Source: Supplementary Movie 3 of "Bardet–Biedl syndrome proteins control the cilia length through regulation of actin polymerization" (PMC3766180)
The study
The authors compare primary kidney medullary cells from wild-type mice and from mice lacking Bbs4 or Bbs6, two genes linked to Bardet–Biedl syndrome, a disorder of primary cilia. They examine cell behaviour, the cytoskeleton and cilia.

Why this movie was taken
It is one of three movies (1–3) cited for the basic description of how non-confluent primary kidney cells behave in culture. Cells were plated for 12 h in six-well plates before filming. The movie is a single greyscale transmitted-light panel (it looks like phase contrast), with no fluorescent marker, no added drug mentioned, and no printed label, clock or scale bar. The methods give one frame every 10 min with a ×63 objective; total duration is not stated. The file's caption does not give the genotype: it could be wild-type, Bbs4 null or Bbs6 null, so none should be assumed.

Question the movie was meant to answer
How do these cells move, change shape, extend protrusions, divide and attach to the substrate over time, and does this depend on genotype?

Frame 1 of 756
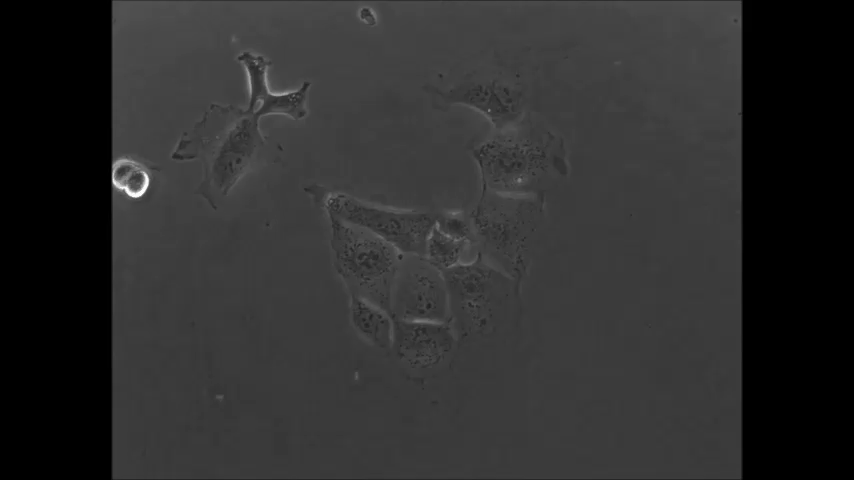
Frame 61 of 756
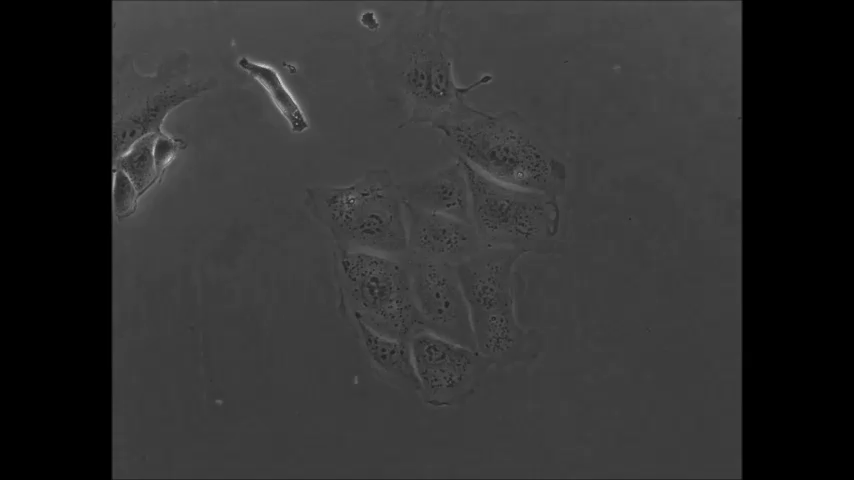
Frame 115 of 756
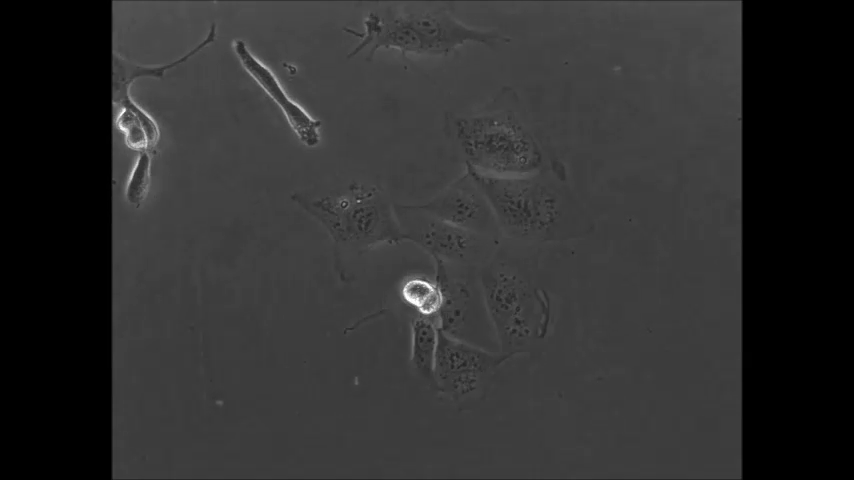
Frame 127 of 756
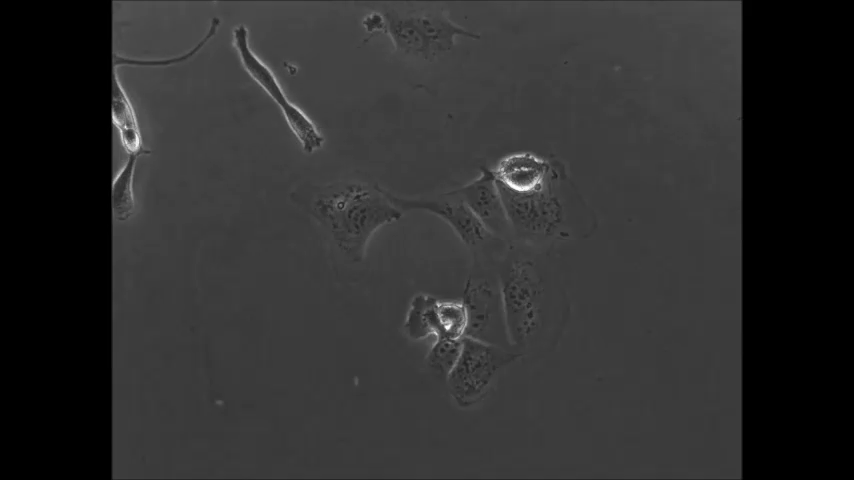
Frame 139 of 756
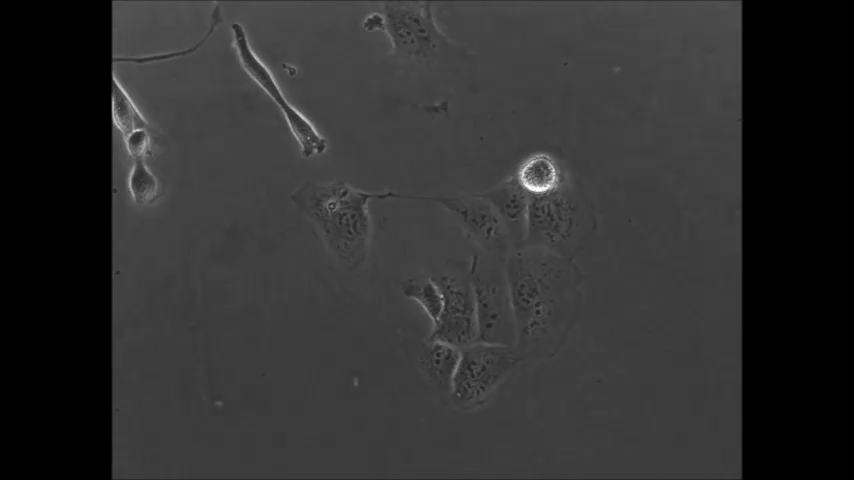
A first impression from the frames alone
One apparent cell pulls apart without rounding, and the lower part later divides normally. Seen: the armed cell becomes a spindle, thins at its waist from about 127, and separates into two active bodies by about 181. No rounding is seen in that time, about 5 h. The lower part rounds reversibly at 236-241, becomes the star cell, and cleaves into two equal daughters at 505-523. Inference: the lower part therefore had a functional nucleus, which argues against an anucleate shed fragment. Remaining explanations are two cells joined end to end, sisters with very late abscission, or traction-driven fission of a binucleate cell. Established: traction can complete separation in some cultured cells that failed cytokinesis.

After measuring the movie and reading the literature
A paired-looking kidney cell pulls apart between divisions
In one wild-type movie, one apparent kidney cell stretches and snaps into two crawling bodies without rounding; it already looks two-lobed five hours earlier, so it is more likely two joined cells separating than one cell tearing in half.

What cannot be tested comes first: the movie has no nuclear, membrane or midbody label, so how many nuclei the starting cell had, and what broke it, remain inference. This is one event in one movie, labelled wild type.

Beside a small island of kidney cells lies an armed, bright-edged body. Over about five hours it straightens into a spindle, doubles in length, thins from 15 to 5 pixels and parts into two bodies that both keep moving. None of the 31 pictures shows rounding. The observation is real.

The lower body can be followed without a break. It rounds briefly at 235-241 without dividing, becomes the star-shaped cell, shows a nucleus-like body, and at 511 cleaves into two similar daughters. The reader was right that it was no anucleate scrap. The upper body leaves the field, and its fate is unknown.

Was it ever one cell? No crisp border is visible. But in 13 of 13 pictures from 7 to 79 a light zone lies between two dark lobes. The same measure finds it in 9 of 9 valid pictures of a pair known to be sisters, the lower body's own daughters, and in 3 of 29 pictures of later single bodies. Those sisters, after a division we can see, spread as a joined, bent pair very like the armed cell, and part only about two hours later. I therefore favour a doublet, sisters or neighbours, at about 70%.

Several things speak against it. The light zone fades to single-body level at 85-127, when the middle is smooth and wide. The neck forms about 10 pixels below it. The joint lasts at least five hours, longer than in the comparison pair. A binucleate cell torn by crawling stays possible, at about one in five.

The source paper pictures this very cell: Figure 1A's black arrowheads follow it from armed cell to separated lower body, but the passages and legends read do not comment on the separation. Its printed 70 min spans about 40 pictures, or 6.5 h at the stated interval. Figure 2 shows other, fluorescent work.

Slow rupture of a persisting bridge is known. The nearest paper opened, PMC5823655, shows fibroblasts halted late in cytokinesis being pulled apart over hours, while truly binucleate ones did not split; PMC6702736 agrees. What is left as new is one unlabelled example in kidney cells. It was not seen in the two other movies opened, one of them only sampled. Labelling nuclei and septin in such pairs after plating would decide.

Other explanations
1) Fission of one binucleate cell by traction, about 22%. For: smooth wide spindle with no light zone at 85-97; waist not at the earlier zone. Against: two lobes at 7-79; in PMC5823655, fibroblasts made binucleate by furrow block moved as single units and did not split this way, though that is another cell type. 2) Lower body an anucleate fragment, under 1%: excluded by its nucleus-like body and division. Upper body a fragment, about 3%: similar lobe, active end, but never seen to divide. 3) Mitosis missed between pictures, under 2%: 0 of 31 pictures rounded, whereas this lineage's mitosis fills 3 consecutive pictures (505, 511, 517). 4) The light zone as phase halo only: possible at 7-25 where the body is bent, less likely at 43-79; the 3 of 29 single-body hits show that the measure can mislead. If so the doublet loses its main support. 5) Splice, drift or identity error: not supported; stepwise continuity and fixed debris. Remaining few per cent: other.

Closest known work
Nearest: PMC5823655 (opened), human BJ fibroblasts halted late in cytokinesis stay joined and, on stiff fibronectin, pull apart over up to 9 h by rupture of the bridge without midbody proteins. Same: slow stretching, thin strand, two units crawling apart, hours after mitosis. Differs: suspension-arrested fibroblasts with known history; here adherent wild-type kidney cells, unknown history, no markers. PMC6702736 (opened), same group, calls it cytofission; septin-stabilised bridges last beyond 24 h in suspension and break after 5-6 h of re-adhesion. PMC2645504 (not opened, abstract), a model of crawling and cytofission. PMC3766180 (opened) pictures the event without comment. Left as new: at most one unlabelled example in normally plated kidney cells, with one product followed through a later division.

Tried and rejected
Sharp border at the waist in 1-91: none resolved at high zoom with local or plain contrast. Areas of the two parts by segmentation: merged with edge and neighbour at 121-169, not used. Rounded diameters at 235, 241 and 505: rings incomplete or merged and the script stopped, not used. First zoom box missed part of the cell. One crop of a second dividing pair missed the cell, so only one sister pair serves as comparison. The large cell rounding at 523-553 as the returned upper body: it enters after about 200 frames out of view, identity cannot be claimed. Mid-line trace strayed at frame 1 and at 535, and took detours on the star cell at 433. Searches 24, 26, 31, 35 and 36 gave no closer paper.

